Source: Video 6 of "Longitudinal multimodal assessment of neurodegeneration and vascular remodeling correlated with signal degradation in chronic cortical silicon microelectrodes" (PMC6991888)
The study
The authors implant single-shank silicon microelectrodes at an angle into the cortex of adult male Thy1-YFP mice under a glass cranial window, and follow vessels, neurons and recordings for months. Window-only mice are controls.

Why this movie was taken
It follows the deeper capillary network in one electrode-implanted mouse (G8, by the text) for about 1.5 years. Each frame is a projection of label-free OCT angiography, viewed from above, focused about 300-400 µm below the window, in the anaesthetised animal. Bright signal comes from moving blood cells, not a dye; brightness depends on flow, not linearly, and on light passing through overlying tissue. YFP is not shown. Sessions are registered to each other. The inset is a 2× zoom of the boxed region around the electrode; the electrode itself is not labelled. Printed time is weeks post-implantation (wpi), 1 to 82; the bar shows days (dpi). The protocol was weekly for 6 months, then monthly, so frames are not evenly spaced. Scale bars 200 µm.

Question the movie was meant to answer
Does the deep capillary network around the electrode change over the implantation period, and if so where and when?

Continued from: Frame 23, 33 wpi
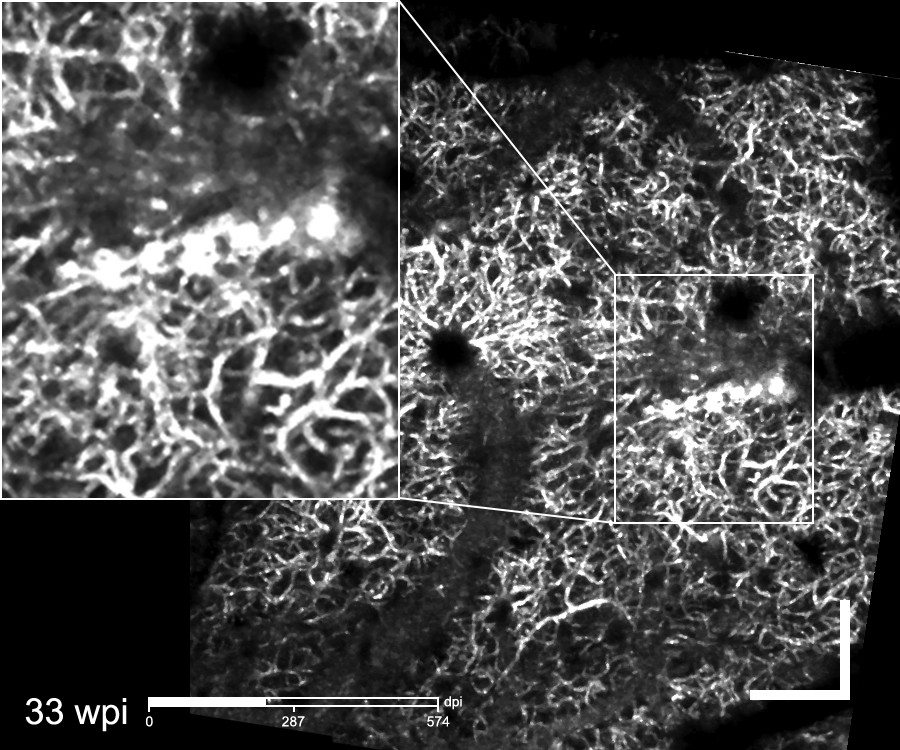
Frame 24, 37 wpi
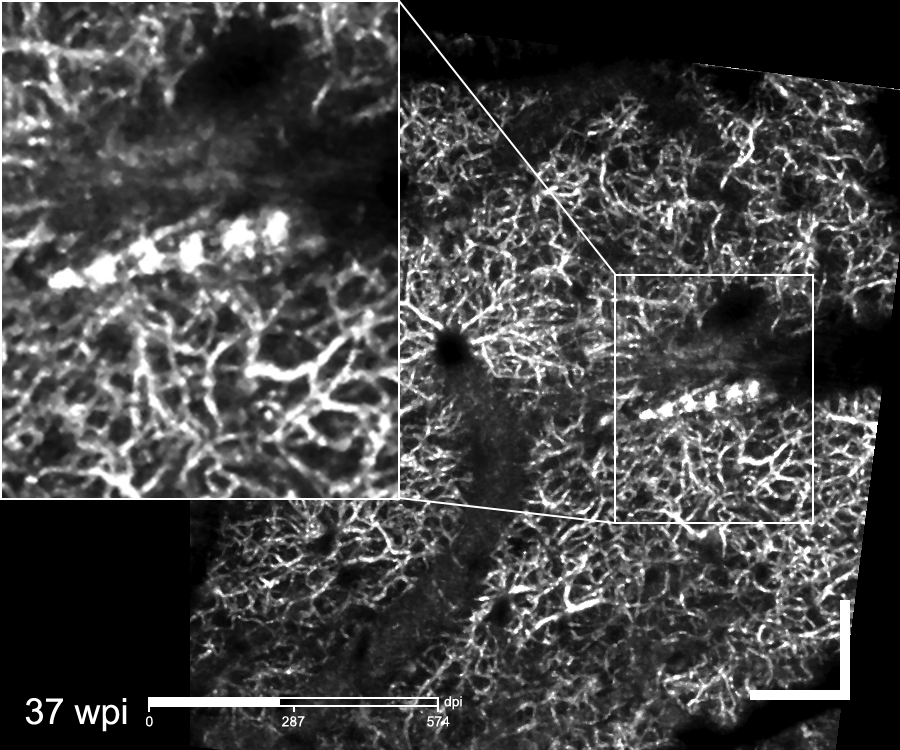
The capillary bed on the lattice side stays perfused from 33 to 37 wpi, so its recovery has held for another month. The thick vessel keeps its position and still joins its upright branch and the tree on its other side, with no recurrence of the 29 wpi displacement. The beds around them form clear closed loops nearly up to the device, which should keep oxygen supply close to it. The curved vessel near the upright branch is thinner and more broken, and some courses below the thick vessel differ; a small depth change explains this more simply than pruning, because the spots are also more separate and the last one has faded.

The opposite side has slipped back: the patch beside the spots shows only streaky haze, with perfused area about half that at 25 wpi, while distant cortex is unchanged. It runs into a dark band along the shank that has widened from about 80 µm through 25 wpi to roughly 160 µm now. A rigid shank should not double the width of its own shadow, so flow loss or something opaque over the trailing side is probably added to it. Vessel loss still cannot be told from silent vessels.

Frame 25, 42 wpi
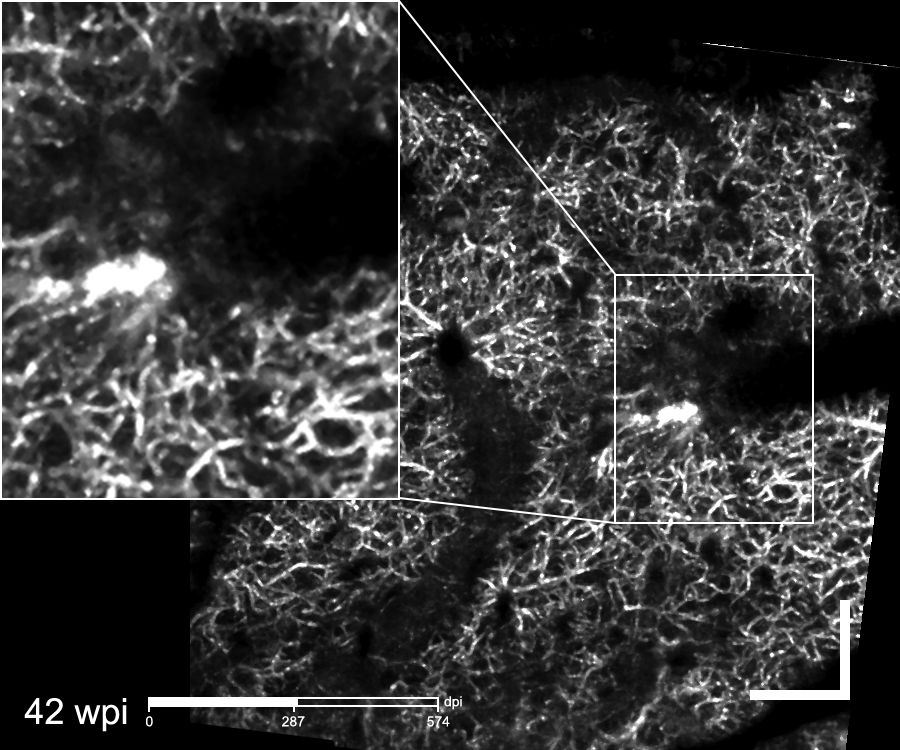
The trailing side of the shank loses nearly all detectable capillary flow between 37 and 42 wpi, and the lattice side loses part of its mesh within about 80 µm of the row. Distant cortex on both sides keeps its perfused area, so the change is local. The plane is also deeper: the dark wedge covers the nearer spots, the thick vessel fades to haze, and branching far from the implant starts to resemble the deeper plane seen at 14-15 wpi. Depth is not enough, however. In that earlier plane the trailing side 120-170 µm from the row still carried flow across nearly a fifth of its area, against about 3% now.

Neurons on that side still show YFP in the same session's merged movie, so at least some light passes, and lost or very slow flow is probably part of the darkness. The looped tree near the thick vessel and a small coiled knot stay within about 10-15 µm of their earlier positions, so the large displacement of 29 wpi has not recurred. The remaining spots merge into one blotch with hazy streaks; shank movement, local swelling or altered device signal could cause that. Stalled capillaries could look like this as well as dead ones.

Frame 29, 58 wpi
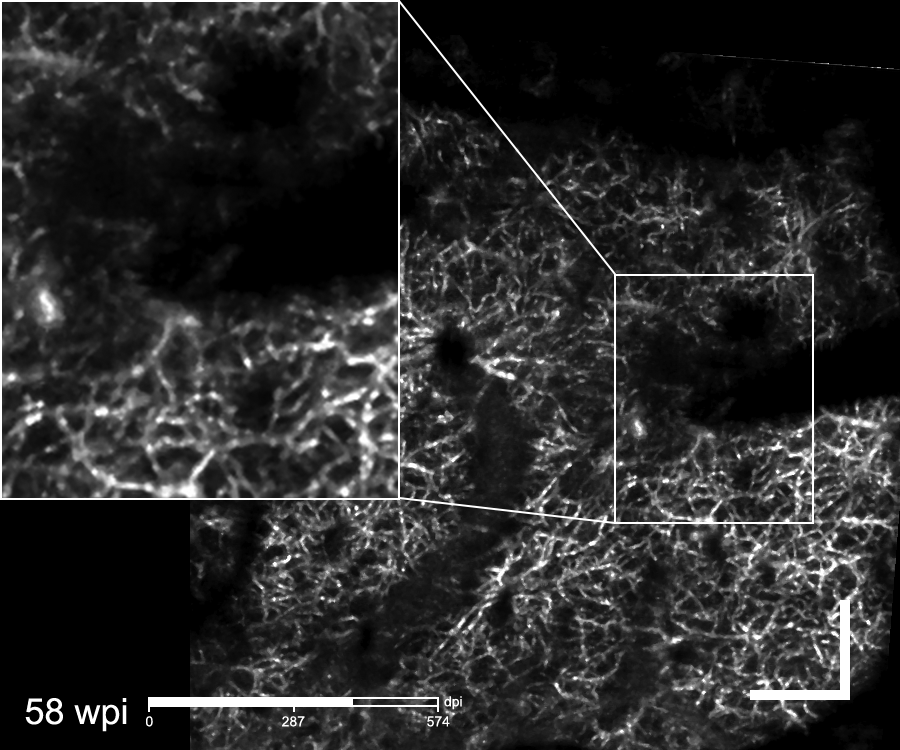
The flow drop-out on the trailing side persists from 42 to 58 wpi, more than a year after implantation, while the lattice farther than about 80 µm from the row stays open and perfused. In four sessions from 46 to 58 wpi almost no capillary carries detectable flow within 170 µm on the trailing side. A forked vessel in the deeper-lying mesh of the lattice side keeps its place through every session, so much of that network is retained rather than rebuilt. The merged blotch at 42 wpi separates into discrete spots by 46 wpi, so it was probably altered device signal and not evidence of lasting swelling.

The row continues to creep toward the lattice, by about 20 µm since 42 wpi. From 50 wpi, a branch rising toward it recurs and ends in haze at its edge. By 58 wpi it stands out because the surrounding fine mesh has thinned, and a poorly filled gap is wider. Stalled or pruned capillaries could explain this, but only one faint spot remains, so depth or transmission may contribute. Cortex well beyond the trailing side also dims over these months, spreading from the window edge; dura or bone regrowth does this in window-only mice, so not all of the late darkness there is vascular. I cannot confidently re-identify the original thick vessel, so its fate is unresolved.

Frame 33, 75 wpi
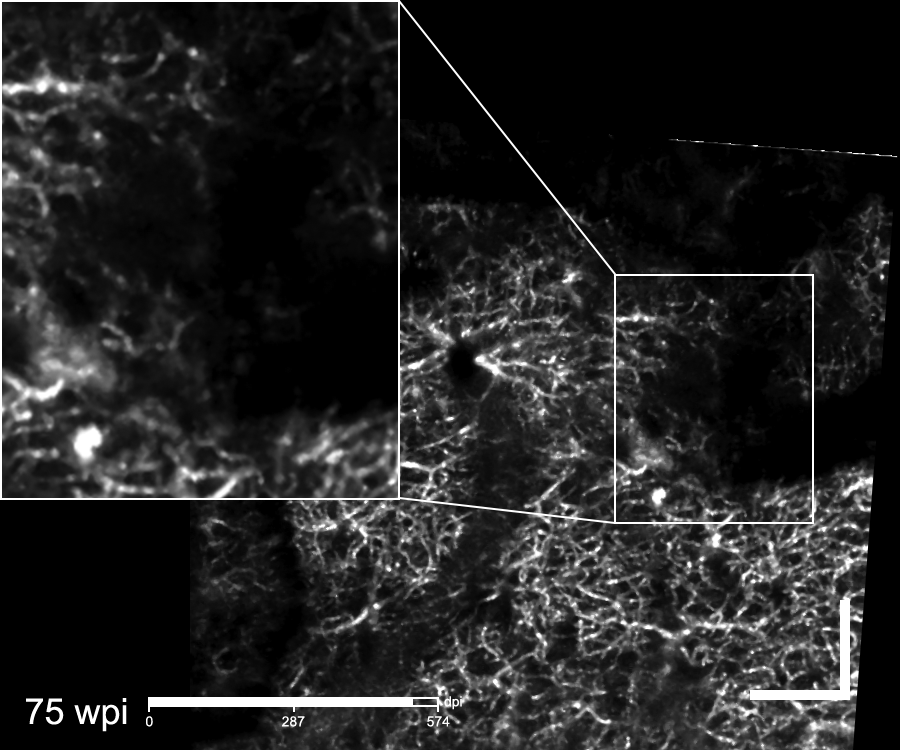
The lattice bed beside the shank stays perfused to 70 wpi, then loses detectable flow over a much wider area by 75 wpi. At 62 wpi the fine mesh refills around the branch rising toward the shank, so the thinning at 58 wpi was probably not pruning. Closed loops persist close to the shadow at 66 and 70 wpi, even as the spots disappear. The trailing side remains almost without detectable flow throughout.

At 75 wpi the lattice edge lies roughly 90-110 µm farther back, and a bright spot reappears over what had been mesh. The distant penetrating vessel, with perfused branches radiating from it, shifts only about 15 µm. The shank has therefore probably moved again relative to this tissue, much faster than its earlier creep, though changed tilt could add to it. Neurons within the newly dark tissue still show YFP in the same session's merged movie, so shadow alone does not explain the missing capillaries and local flow loss is likely. Fully dark ground far beyond the shank is better explained by the spreading opacity there. Farther out, the lattice stays dense, arguing against global flow failure; return of the old branches would favour a simple tilt change.

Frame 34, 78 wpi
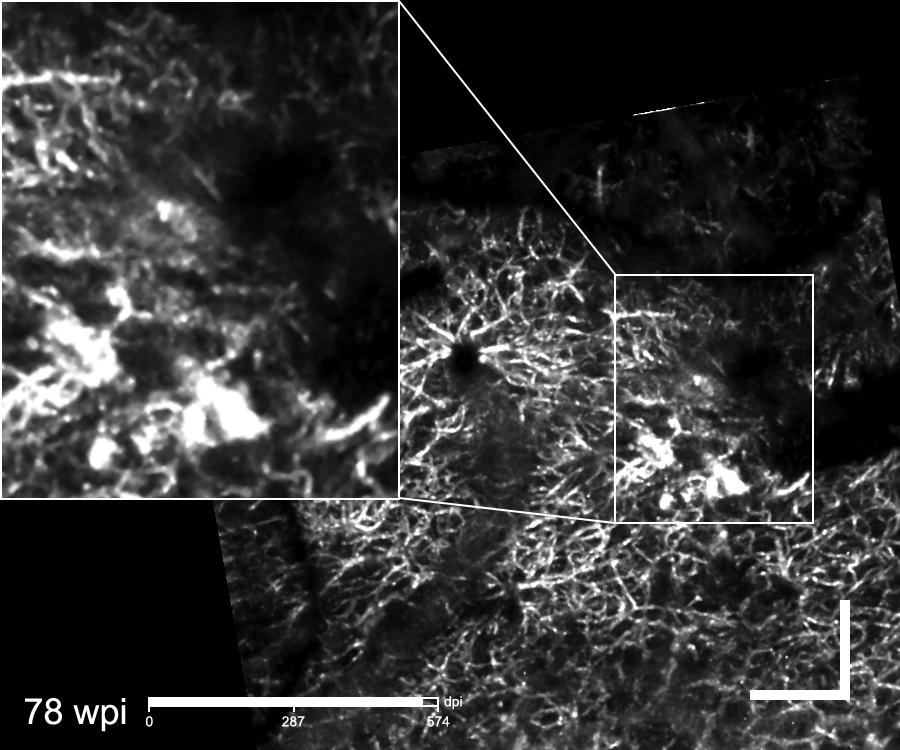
Blood flow becomes detectable again across part of the tissue beside the shank between 75 and 78 wpi, so the 75 wpi darkness there was not all permanent capillary death. Fine, broken branches now cross much of the former void on the lattice side, but I cannot match them to the old thick vessel and its tree. The return of the same branches, my test for a simple tilt change, is therefore not met.

The new feature is a set of irregular, intensely bright patches up to roughly 80 µm wide, far broader than capillaries. One lies where there was haze at 75 wpi, while the neighbouring bright spot and the distant penetrating vessel barely move. Enlarged or tortuous vessels with strong flow could produce them, as could vessels blurred together by motion, or device signal as at 29 wpi. I would not yet call this new vessel growth.

The tissue nearer the shank remains dark, and the rotated field and brighter area beyond the shank show that optical conditions also changed.

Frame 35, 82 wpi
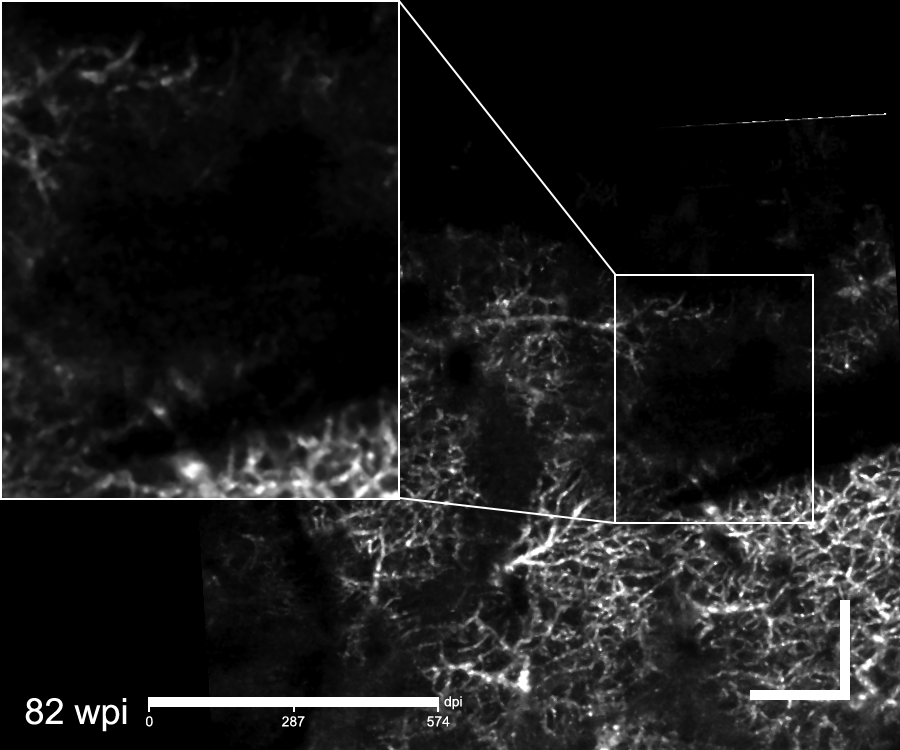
Capillaries on both sides of the shank again lose detectable flow by 82 wpi, leaving a dark region about 400 µm across, part of it the shank's own shadow. The intense patches of 78 wpi are gone, so they give no evidence of lasting new vessels; brief enlarged flow or altered signal remains possible. Spots reappear in a short line near the region's edge, so the device now lies about 50 µm farther into the former lattice than at 75 wpi.

Just past a nearly straight margin, the lattice is dense and strongly perfused. The penetrating vessel keeps its place but loses most of its radiating branches, while a long vessel appears beside it, and cortex beyond the shank is black to the window edge; changed depth and overlying opacity therefore contribute. Yet scattered YFP neurons lie inside the flow-free tissue in the same session's merged movie, so shadow is not the whole cause, and stalled or lost capillaries are likely too. The old thick vessel and its tree have not returned.

Over the series, the bed held up for six months beside a slowly drifting shank, dropped out at 29 wpi, partly recovered by 33 wpi, and lost flow more lastingly from 42 wpi, while the lattice farther out stayed perfused.

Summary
Mouse cortical capillaries carry red cells from penetrating arterioles through a looped mesh to venules, supplying oxygen and glucose to neurons. Loops give blood alternative routes when a segment closes. Late in the first week detectable flow fell across the whole field, then returned by 2 wpi. From 5 to 25 wpi the lattice side was largely stable: a sharp gap at 10 wpi refilled in the same architecture by 11 wpi, and branching that changed at 14 wpi returned at 15 wpi. Meanwhile the row of device spots crept sideways into this bed, about 60 µm from 2 to 21 wpi, leaving sparser tissue behind it. At 29 wpi the trailing side dropped out and nearby tissue was displaced by about 40 µm; by 33 wpi flow had partly returned. From 42 wpi the trailing side carried almost no detectable flow, and the lattice thinned within about 80 µm of the row. The dark area widened at 75 wpi, partly refilled at 78 wpi and was largest at 82 wpi, while the lattice farther out stayed dense.

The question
Yes, detectable perfusion around the electrode changed, mainly late and mainly close to the shank. The early dip was field-wide, so it shows no clear local loss. The first abrupt local loss is at 29 wpi, when perfused area 70-120 µm into the trailing side fell from about a fifth to 1% while distant cortex held. It partly recovered by 33 wpi, slipped by 37 wpi and failed again from 42 wpi. The later plane is deeper, but a similar plane at 14-15 wpi still showed trailing-side flow, so depth does not explain the loss. At 75-82 wpi the loss spread into the former lattice; neurons there still show YFP in the merged movie, so shadow is not the whole cause. Overlying opacity, which in window-only mice comes from dura or bone regrowth, explains some of the darkness beyond the shank. Permanent capillary death, sprouting and pruning are not demonstrated, and no pre-implant image exists.

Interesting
1. The shank drifts relative to the capillaries, by about 120 µm from 2 to 54 wpi and roughly 270 µm net by 82 wpi, measured against the distant penetrating vessel. Depth change would move the spots along the shank, not sideways. Confidence in relative movement is moderate to high before 70 wpi and lower afterwards; which side moves is unknown. A second implanted mouse shows similar drift. Full OCT volumes with the skull, window and shank in view would tell.

2. Loss is one-sided: the trailing side empties first while the leading side keeps its loops. Capillaries left behind may be stretched and collapse, whereas those ahead are pushed together but stay open. Confidence is moderate for the asymmetry, low for the mechanism. Two-photon imaging of dyed plasma in endothelial-reporter mice would separate silent, stretched and missing vessels.

3. The 29 wpi drop-out and displacement partly reversed by 33 wpi, and neuronal YFP vanished from the same patch. A local bleed or swelling would block light and compress capillaries together. Confidence is low to moderate. Daily OCT, a plasma-leak tracer and histology for iron and collagen-IV "empty" sleeves would help.

